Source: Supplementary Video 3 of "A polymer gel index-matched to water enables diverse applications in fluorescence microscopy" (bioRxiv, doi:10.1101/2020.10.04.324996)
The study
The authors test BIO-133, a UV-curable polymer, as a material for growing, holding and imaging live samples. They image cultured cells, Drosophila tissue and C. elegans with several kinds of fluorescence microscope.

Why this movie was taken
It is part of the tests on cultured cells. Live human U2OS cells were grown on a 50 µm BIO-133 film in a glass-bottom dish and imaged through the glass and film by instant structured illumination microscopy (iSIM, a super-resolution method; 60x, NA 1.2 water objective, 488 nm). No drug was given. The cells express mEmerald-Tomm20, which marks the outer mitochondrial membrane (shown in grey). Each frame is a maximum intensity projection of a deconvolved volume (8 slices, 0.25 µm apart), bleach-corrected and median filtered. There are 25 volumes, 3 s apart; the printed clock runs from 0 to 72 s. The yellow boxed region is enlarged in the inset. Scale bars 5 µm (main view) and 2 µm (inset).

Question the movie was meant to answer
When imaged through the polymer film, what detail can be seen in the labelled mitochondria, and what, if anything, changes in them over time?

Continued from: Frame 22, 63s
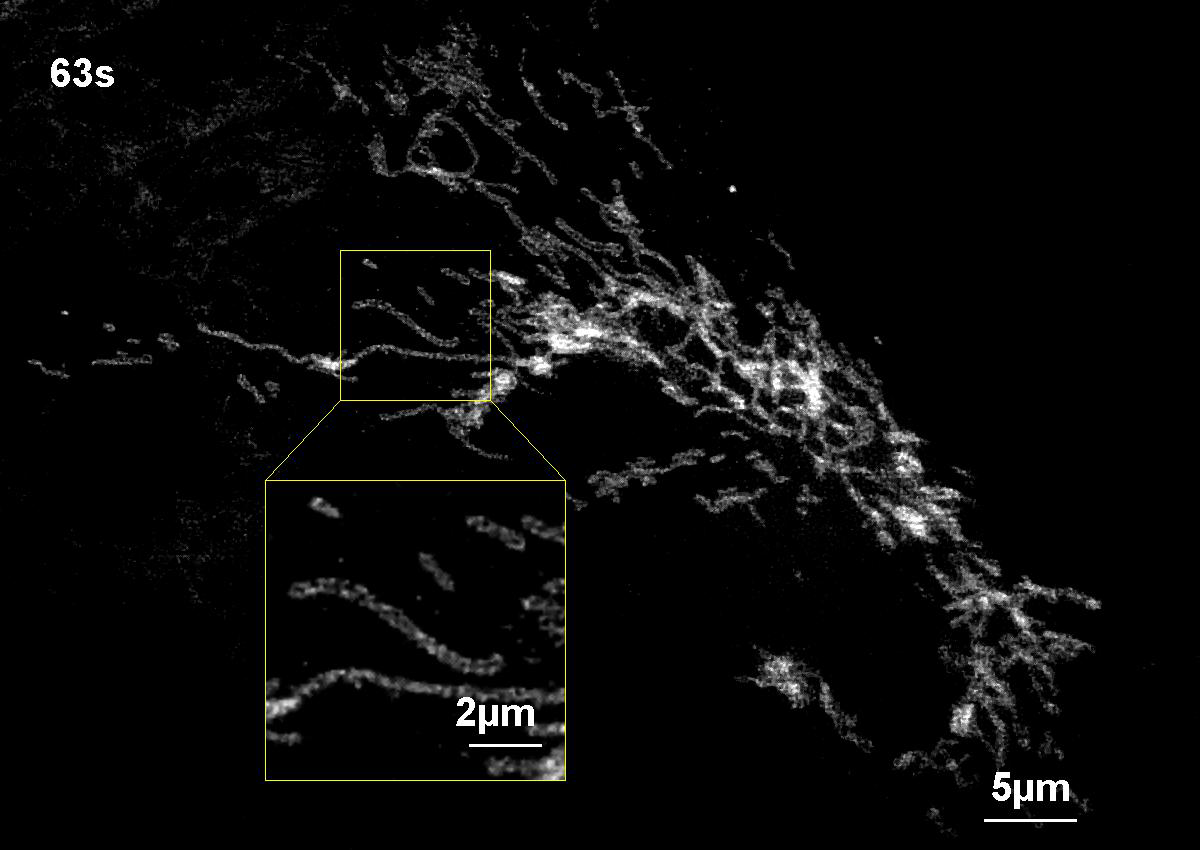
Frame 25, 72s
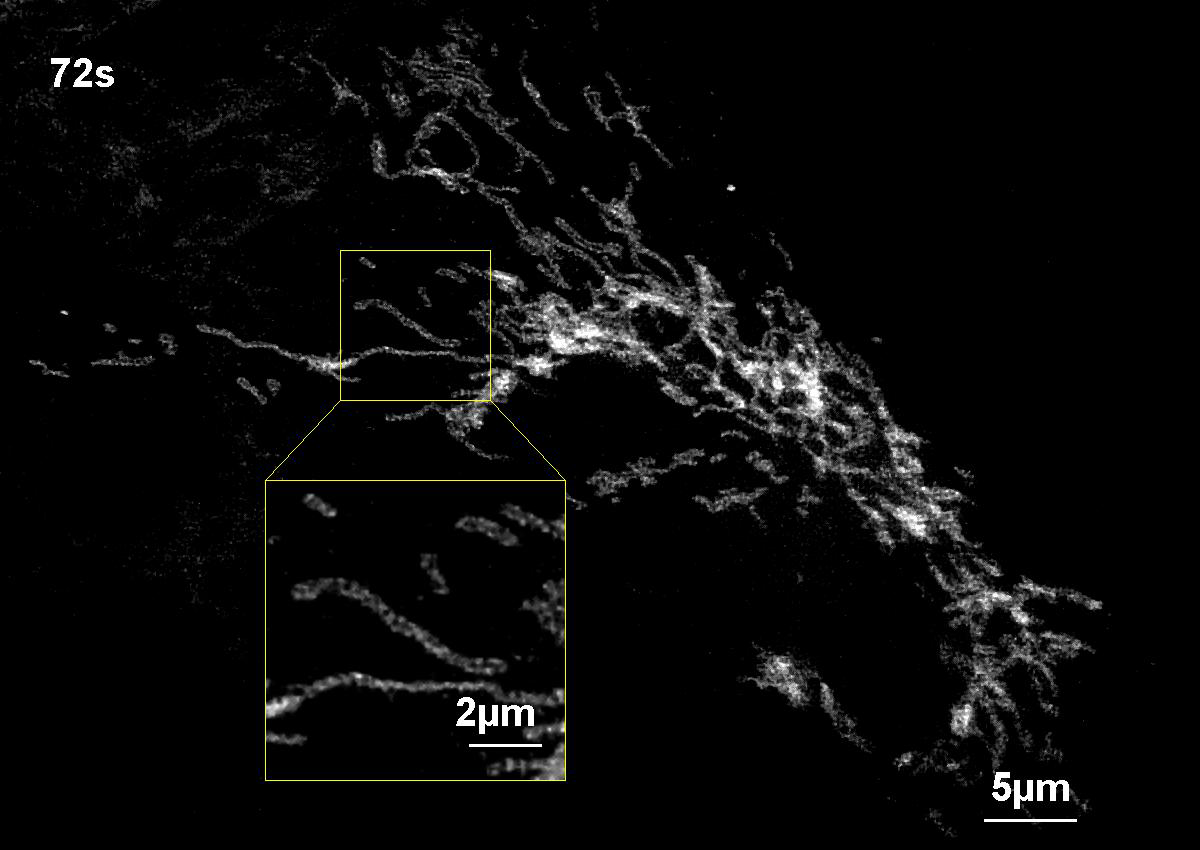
The smallest mitochondrion's return toward the cell body stalls. After 63 s it shifts only slightly, if at all, and keeps its tilt, as if its motors had detached or were pulling evenly against each other. The withdrawn mitochondrion near the cell body does the reverse, sliding about 0.5 µm outward by 72 s. Its partner shifts outward by about half as much and they overlap in length again, but their outlines remain separate. The separation noted at 63 s was therefore temporary, and shared motion of the two suggests common tracks or local flow.

The 6 µm tubule uncurls its inner tip by 69 s. The formerly waisted mitochondrion steepens, bends and thins at one point; a faint link still joins its parts at 72 s. The long tubule forms a kink near the cell body at 72 s, about where it was kinked at 9–27 s; that kink relaxed without a break, so bending is more likely than an incipient division.

Over 72 s, then, the resolved outer membranes reveal flexing, pivoting and reversible transport within a stable network. No definite fusion or fission occurred in the boxed region, whereas outside it mitochondria joined end to end and parted within seconds.

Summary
Mitochondria in these cells form a crowded, mostly tubular network whose free peripheral members flex, move, meet and part while the overall layout persists. Tomm20 outlines each outer membrane; the tracks and motors that probably bend and carry the organelles are unlabelled. From 0 to 27 s the boxed mitochondria mainly bent and pivoted; the 6 µm tubule hooked its outer tip by 15–18 s and reopened it by 21–24 s. The smallest mitochondrion paused until 30 s, ran about 1 µm outward by 36 s, continued in steps to 48 s, pivoted, then returned about 0.9 µm by 63 s and stalled. The long tubule arched, bent sharply from 42 s, then rounded again. One short mitochondrion pinched repeatedly (24, 33, 57 s) without clearly dividing. Outside the box, toward the cell margin, a tubule parted from its neighbour by 3 s, and a 2 µm mitochondrion joined a tubule's tip at 9 s, left by 18 s and ran 1.8 µm inward.

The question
The movie answers this clearly for outer-membrane structure and movement, and partly for remodelling. Paired membrane edges around an unlabelled lumen, rounded tips and transient waists are resolved through the film. By 54–72 s the outlines are grainier, probably from bleaching, but the organelles remain traceable. Bending, pivoting, reversible transport and end-to-end joining and parting all occur within 72 s. No definite fission or fusion occurred in the box; outside it there are strong candidates, but projection and a single outer-membrane marker cannot prove that membranes or contents merged. Without a no-film comparison, the movie cannot show whether the polymer costs any resolution or changes mitochondrial behaviour.

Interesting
First, the 2 µm mitochondrion closed a 0.5 µm gap, formed one line with a tubule at 9–15 s, then left at the same length and moved at about 0.6 µm/s. This could be brief fusion followed by fission, as reported in HeLa cells [PMC3359327], or docking without fusion. I am confident of the joining and parting, not of fusion. Photoactivating a matrix marker in one partner would show whether contents mix, and labelled Drp1 would show whether division machinery gathers at the join.

Second, the smallest boxed mitochondrion pivoted before reversing. This could reflect a handover between opposing motors or a switch of track. I am confident of the movement, not its cause. Imaging labelled microtubules alongside, with brief kinesin or dynein inhibition, would test it.

Third, the long tubule lost its straightness, including beyond the box, while its far outer end stayed within about 0.1 µm of its place. It may have gained slack, been pushed from the cell body, or followed a buckling microtubule; stress from light is also possible. Confidence is moderate; microtubule imaging and lower light doses would separate these.

